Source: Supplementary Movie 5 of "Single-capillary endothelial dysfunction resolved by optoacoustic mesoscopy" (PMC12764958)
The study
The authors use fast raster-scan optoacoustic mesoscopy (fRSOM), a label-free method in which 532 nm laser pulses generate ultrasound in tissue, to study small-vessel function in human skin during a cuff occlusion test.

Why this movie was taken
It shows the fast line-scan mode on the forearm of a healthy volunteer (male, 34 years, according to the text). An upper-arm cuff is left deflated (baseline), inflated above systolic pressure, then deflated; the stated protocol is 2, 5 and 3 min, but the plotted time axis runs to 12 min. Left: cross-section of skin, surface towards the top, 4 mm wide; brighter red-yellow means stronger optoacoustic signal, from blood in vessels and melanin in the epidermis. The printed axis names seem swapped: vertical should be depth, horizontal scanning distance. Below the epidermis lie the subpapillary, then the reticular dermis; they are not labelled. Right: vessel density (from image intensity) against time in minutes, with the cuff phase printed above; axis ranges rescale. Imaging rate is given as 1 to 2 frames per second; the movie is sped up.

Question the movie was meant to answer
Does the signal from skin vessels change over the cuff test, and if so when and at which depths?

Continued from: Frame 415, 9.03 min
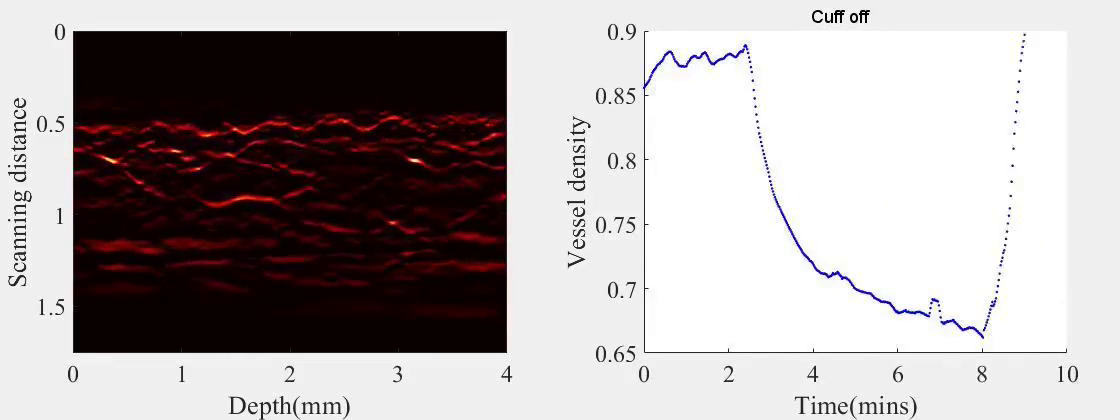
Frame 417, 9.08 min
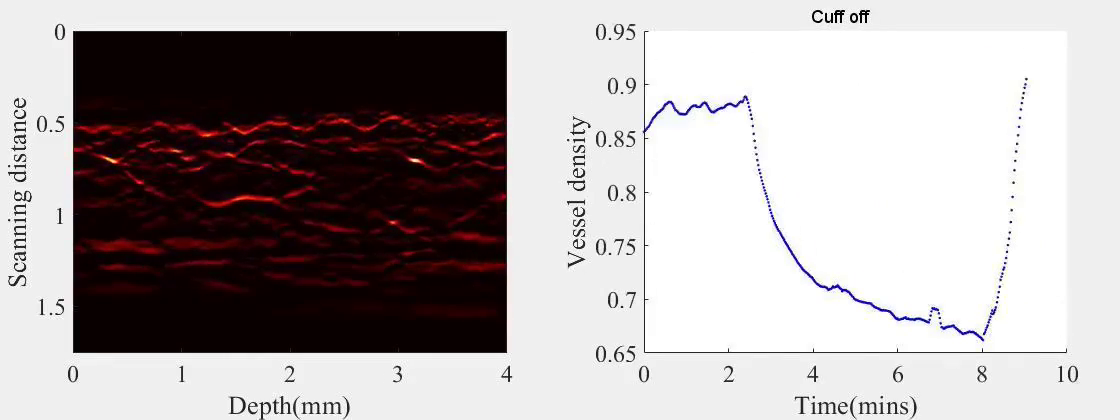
The skin is still gaining blood beyond its resting content, but the surge is easing. Vessel density rises over these three seconds from about 0.90 to 0.906, so my last note was slightly early in saying it had passed 0.90. The density now stands about 2% above the earlier peak of 0.889 and 3% above the mean resting level. The overshoot is still no larger than the spread of the resting swings, but it follows a steep, continuous refill, which makes hyperaemia the likelier reading.

The latest points climb at roughly 0.2 per min, against 0.45 per min during the surge; the extended density axis exaggerates this slowing but does not create it. Dilated small vessels are probably nearing their distended volume, so venous outflow is catching up with inflow. Volume alone cannot show whether flow has peaked.

The sloping vessel, its lengthwise segment and the oblique upper-dermal vessels hold their courses and contrast, so no layer can be credited with this last gain.

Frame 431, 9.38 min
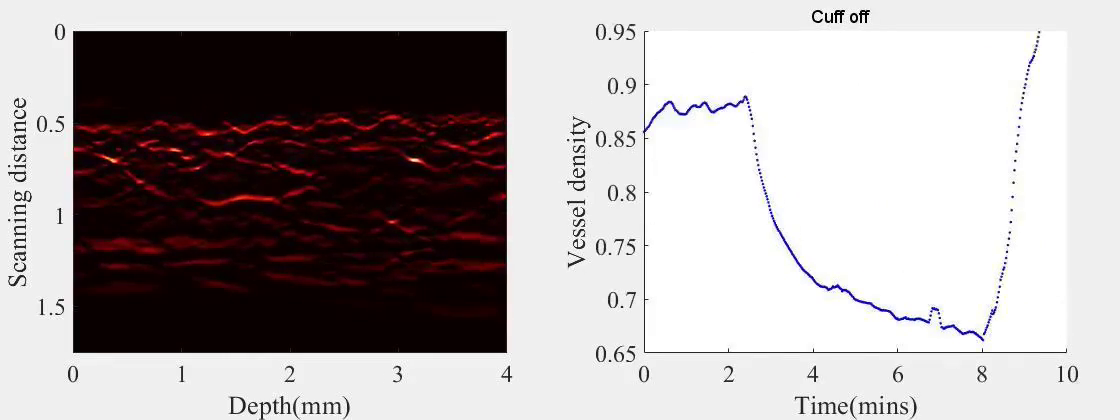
The skin now holds clearly more blood than at rest. About 1.3 min after release, vessel density has climbed from 0.906 to the 0.95 limit of the axis, roughly 7% above the earlier peak of 0.889. That excess is larger than the whole resting range, so the overshoot left uncertain in my last note now makes a strong case for reactive hyperaemia.

Filling slows to about 0.1 per min near 9.2 min, then picks up again to about 0.2 per min, so my suggestion that the vessels were nearing their distended volume was premature. Inflow through dilated arterioles probably still exceeds venous outflow, with compliant venules storing the surplus. The brief slowing could reflect a change in vessel tone, or slight movement.

The gain lies mainly in the upper dermis. Measured against the epidermis, whose melanin should not change, the subpapillary and oblique upper-dermal vessels now stand roughly 35 to 65% above their resting signal, against about 23% for the sloping vessel and 16% for its lengthwise segment, and the upper vessels have gained most since 9.05 min. This favours superficial filling, although the epidermis is an imperfect reference.

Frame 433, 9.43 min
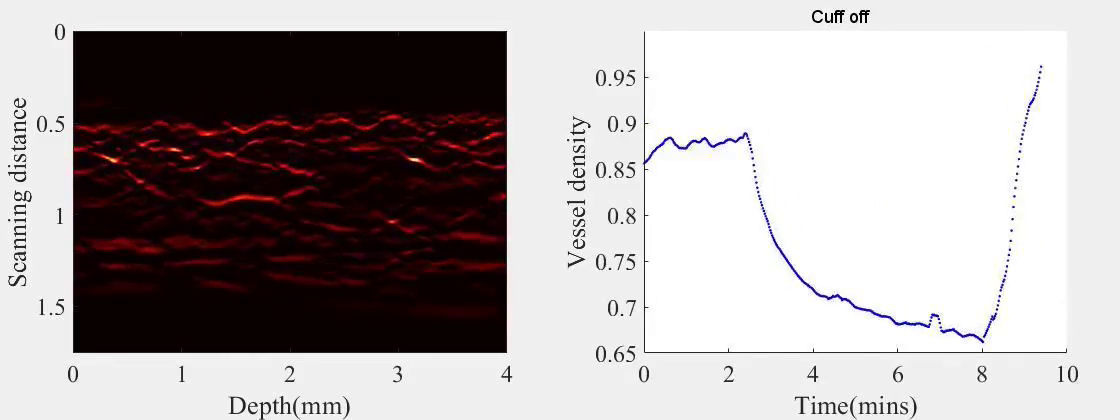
The skin is still taking in more blood than its veins carry away, and faster than a few seconds ago. Vessel density rises from about 0.95 to 0.96 in roughly three seconds, about 8% above the earlier peak of 0.889. The latest points climb at roughly 0.2 per min or slightly more. The pick-up after the slowing near 9.2 min has therefore strengthened, although the rate remains below the 0.45 per min of the main surge.

This two-step filling could mean that compliant venules are distending after the first vessels refilled, or that arteriolar tone briefly rose and then relaxed again. Slight movement could also shape so short a change, and blood volume alone cannot tell whether flow is still increasing.

The sloping vessel, its lengthwise segment and the oblique upper-dermal segments keep their courses and contrast, so this frame adds no support for my tentative suggestion of superficial filling. The hyperaemic peak has not yet been reached.

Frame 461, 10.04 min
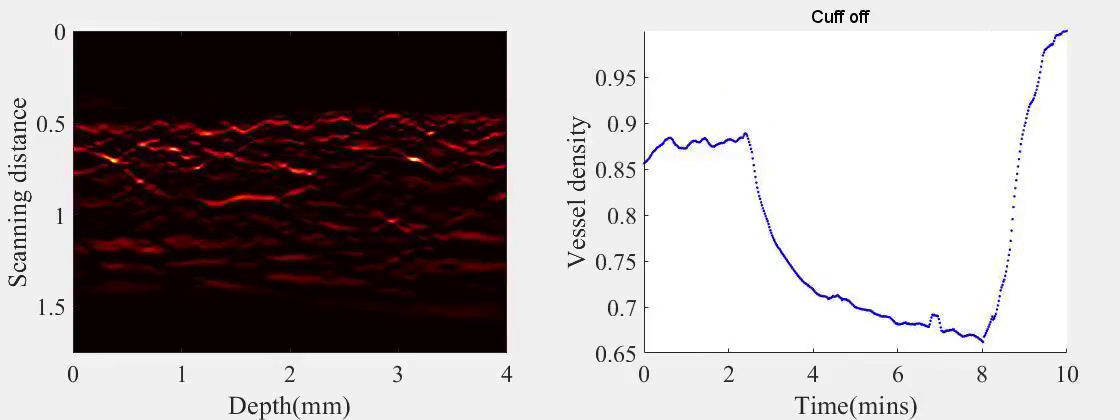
The skin's vessels are approaching their fullest state, with inflow and venous outflow coming close to balance. Vessel density climbs quickly from 0.96 to 0.98 by about 9.5 min, then slows sharply. After one small step near 9.75 min, it creeps up at roughly 0.02 per min to 1.0, about 12% above the earlier peak of 0.889. Reaching almost exactly 1.0 suggests the trace is normalised to its maximum, so this may be the hyperaemic peak, though no decline is visible yet.

The late filling is mostly superficial: subpapillary and oblique upper-dermal vessels, and the sloping vessel, brighten by a further 10 to 25% after 9.4 min, while the lengthwise reticular segment and the deepest bands hardly change. Relative to the epidermis, upper-dermal vessels now stand about 45 to 100% above rest and the lengthwise segment only about 13%. The subpapillary plexus, rich in venules, is therefore probably where most of the surplus blood sits.

In other studies, skin flow measured by laser Doppler peaks on average about 40 to 45 s after release (PMC13257645). Blood volume still rising at two minutes therefore probably reflects compliant venules storing blood, rather than flow still increasing.

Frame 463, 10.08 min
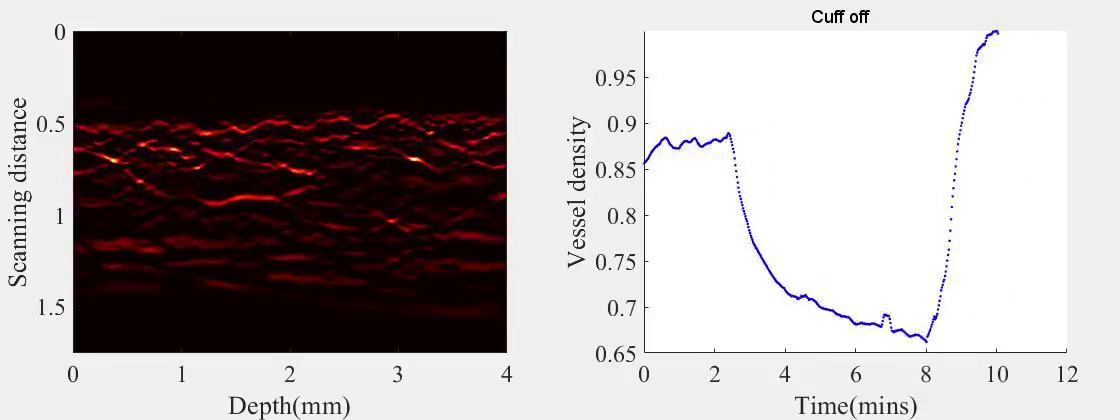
The skin's vessels hold at or very near their fullest state, about two minutes after release, with inflow and venous outflow roughly matched. Vessel density stays close to 1.0, and its last points slip by about 0.002, the first downward step since the steep refill began. That is no larger than the small fluctuations seen during the pauses in occlusion, so it may mark the hyperaemic peak but does not yet show recovery. The longer time axis makes the refill look steeper without changing its rate.

The sloping vessel, its lengthwise segment, the short oblique upper-dermal vessels and the deepest bands keep their courses and contrast apart from flicker, so no layer is yet losing blood.

If this is the turning point, arterioles are probably regaining tone as ischaemic metabolites wash out, while distended venules keep blood volume high. A sustained fall would be needed to support that.

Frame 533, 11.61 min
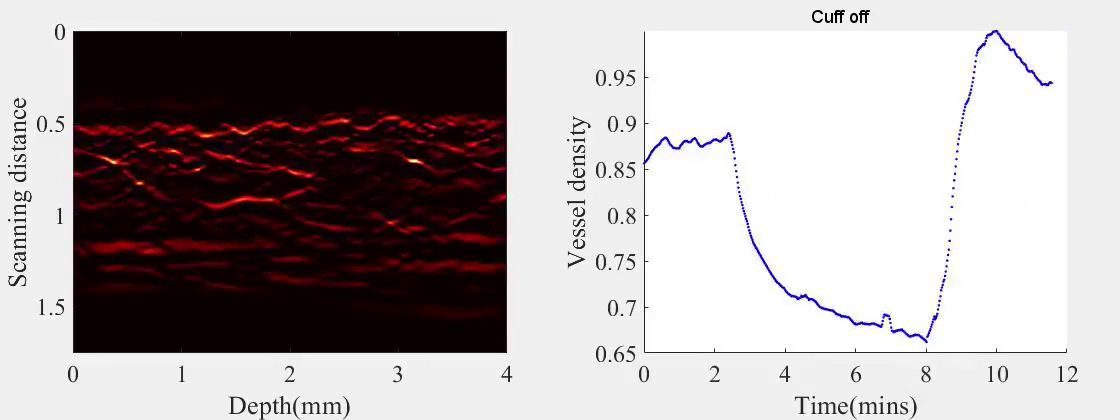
The skin is now giving back its surplus blood, so the turn near 10 min was the hyperaemic peak. Vessel density falls steadily from 1.0 to about 0.942 by 11.35 min, roughly 0.04 per min, about a tenth of the refill's fastest rate. Arterioles are probably regaining tone as ischaemic metabolites wash out, while distended venules recoil and drain through veins that are open again.

Recovery is incomplete. Density still lies about 6% above the earlier peak of 0.889, with a little under half the excess over rest lost. It holds near 0.943 for the last 15 s or so, a pause that could be vasomotion or noise.

The surplus leaves the upper dermis fastest. Relative to the epidermis, the oblique and subpapillary vessels fall from about 45–100% above rest to about 20–65%, and the lengthwise reticular segment is already back near its resting level, while every vessel keeps its course. The deepest bands look stronger as total density falls, but the epidermis regains brightness with them, so display scaling explains this better than deep vessels filling.

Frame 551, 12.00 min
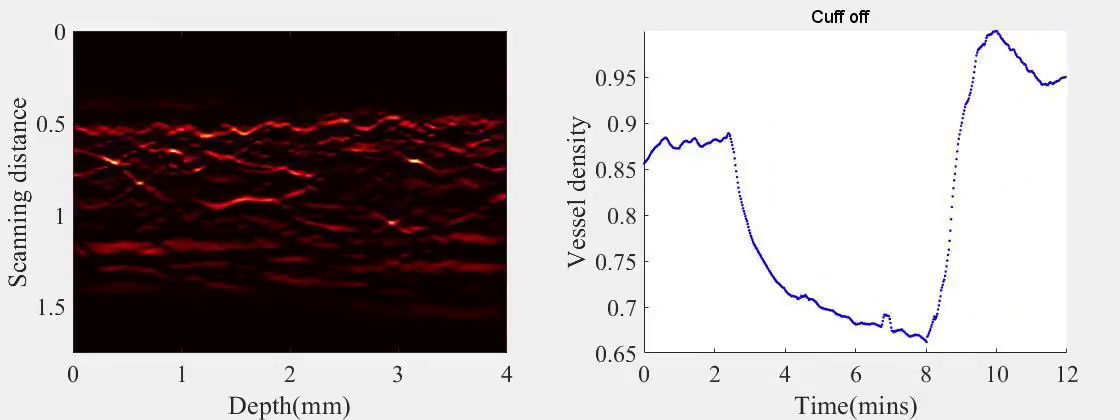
The skin has stopped returning to its resting state and is gaining a little blood again, four minutes after release. Vessel density turns up from about 0.943 to 0.950 over the last 25 s, roughly 0.02 per min, so what I called a pause was the bottom of a shallow trough. The gain is smaller than the resting swings, which makes returning vasomotion more likely than a second hyperaemic wave: arterioles regaining tone may again be constricting and relaxing slowly. Slight movement or noise could also explain it, and one trough cannot establish a rhythm.

One small reticular-dermal spot brightens slightly, while the sloping vessel, its lengthwise segment, the upper-dermal vessels and the deepest bands hold steady, so no layer accounts for the gain.

The record ends with blood content still about 8% above the resting mean. Venules probably still hold surplus blood, but whether density returns fully to rest remains unseen.

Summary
Forearm skin vessels store blood according to the balance of arterial inflow, arteriolar tone and venous drainage; haemoglobin in red cells reports that content. At rest (0–2 min), vessel density wavered between 0.856 and 0.884, perhaps through vasomotion. After cuff inflation near 2.05 min, it peaked at 0.889 near 2.4 min, then fell quickly to 0.74 by 3.6 min and more slowly, in small steps, to 0.662 by 8 min. Small vessels probably recoiled and emptied into compliant forearm veins; in another study, hand veins widened by about 10% during such occlusion (PMC12420749).

Release came near 8.05 min, about a minute later than the stated protocol. Filling began slowly, while flat streaks disturbed the section, surged from 8.33 to 9 min, and reached 1.0 near 10 min, about 12% above the earlier peak. This reactive hyperaemia fits ischaemia-dilated arterioles receiving restored pressure, with venules storing the surplus. Density fell to 0.942 by 11.35 min as tone probably recovered, then rose to 0.950, so recovery was incomplete at 12 min.

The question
Yes: the signal changes clearly over time, and the depths differ. Loss starts near 2.4 min, refilling near 8 min and the peak near 10 min. Upper-dermal vessels empty first, halfway by about 2.7 min; the lengthwise reticular segment follows, halfway by about 3.4 min, but ends the most depleted, at about a third of its resting signal relative to the epidermis, against half to three-quarters higher up. All depths refill together between 8.5 and 8.8 min. Overshoot is largest in the upper dermis, about 45–100% above rest, against 30% in the sloping vessel and 13% in the lengthwise segment. The deepest bands follow the epidermis, not the cuff, and are probably reverberation.

The plotted trace combines all depths. The whole section also lies about 20 µm farther from the detector during occlusion and returns on refilling, so displacement could contribute. Emptying remains likelier, because the study's volumetric scans show dermal vessels fading and returning beneath a persistent epidermis; another forearm study also reports falling dermal blood volume (PMC13415847). One volunteer gives no measure of variability.

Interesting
1. Occluded skin kept losing blood for over five minutes, in small steps. Veins may yield slowly, or vessel tone may push blood out in pulses. The loss is fairly sure, its cause unsure, and the brief rises near 4.5 and 6.8 min coincide with streaks that suggest movement. Simultaneous laser Doppler, forearm vein ultrasound and local tone blockade could separate these.

2. Blood volume peaked two minutes after release and filled unevenly, slowing near 9.2 min. Laser Doppler flow in other skin peaks within about 45 s on average (PMC13257645), so venules may keep distending after flow has peaked. The timing is clear, the mechanism only moderately likely. Pairing fRSOM with a flow measurement, and changing arm height to alter venous pressure, would test it.

3. The surplus blood sat mostly in the upper dermis. Subpapillary venules may be more compliant, or their arterioles may dilate more. The ranking is moderately sure, because it rests on the epidermis as a constant reference in frames that appear individually scaled. Fixed scaling, depth-resolved traces with motion correction, and a second wavelength would test it.

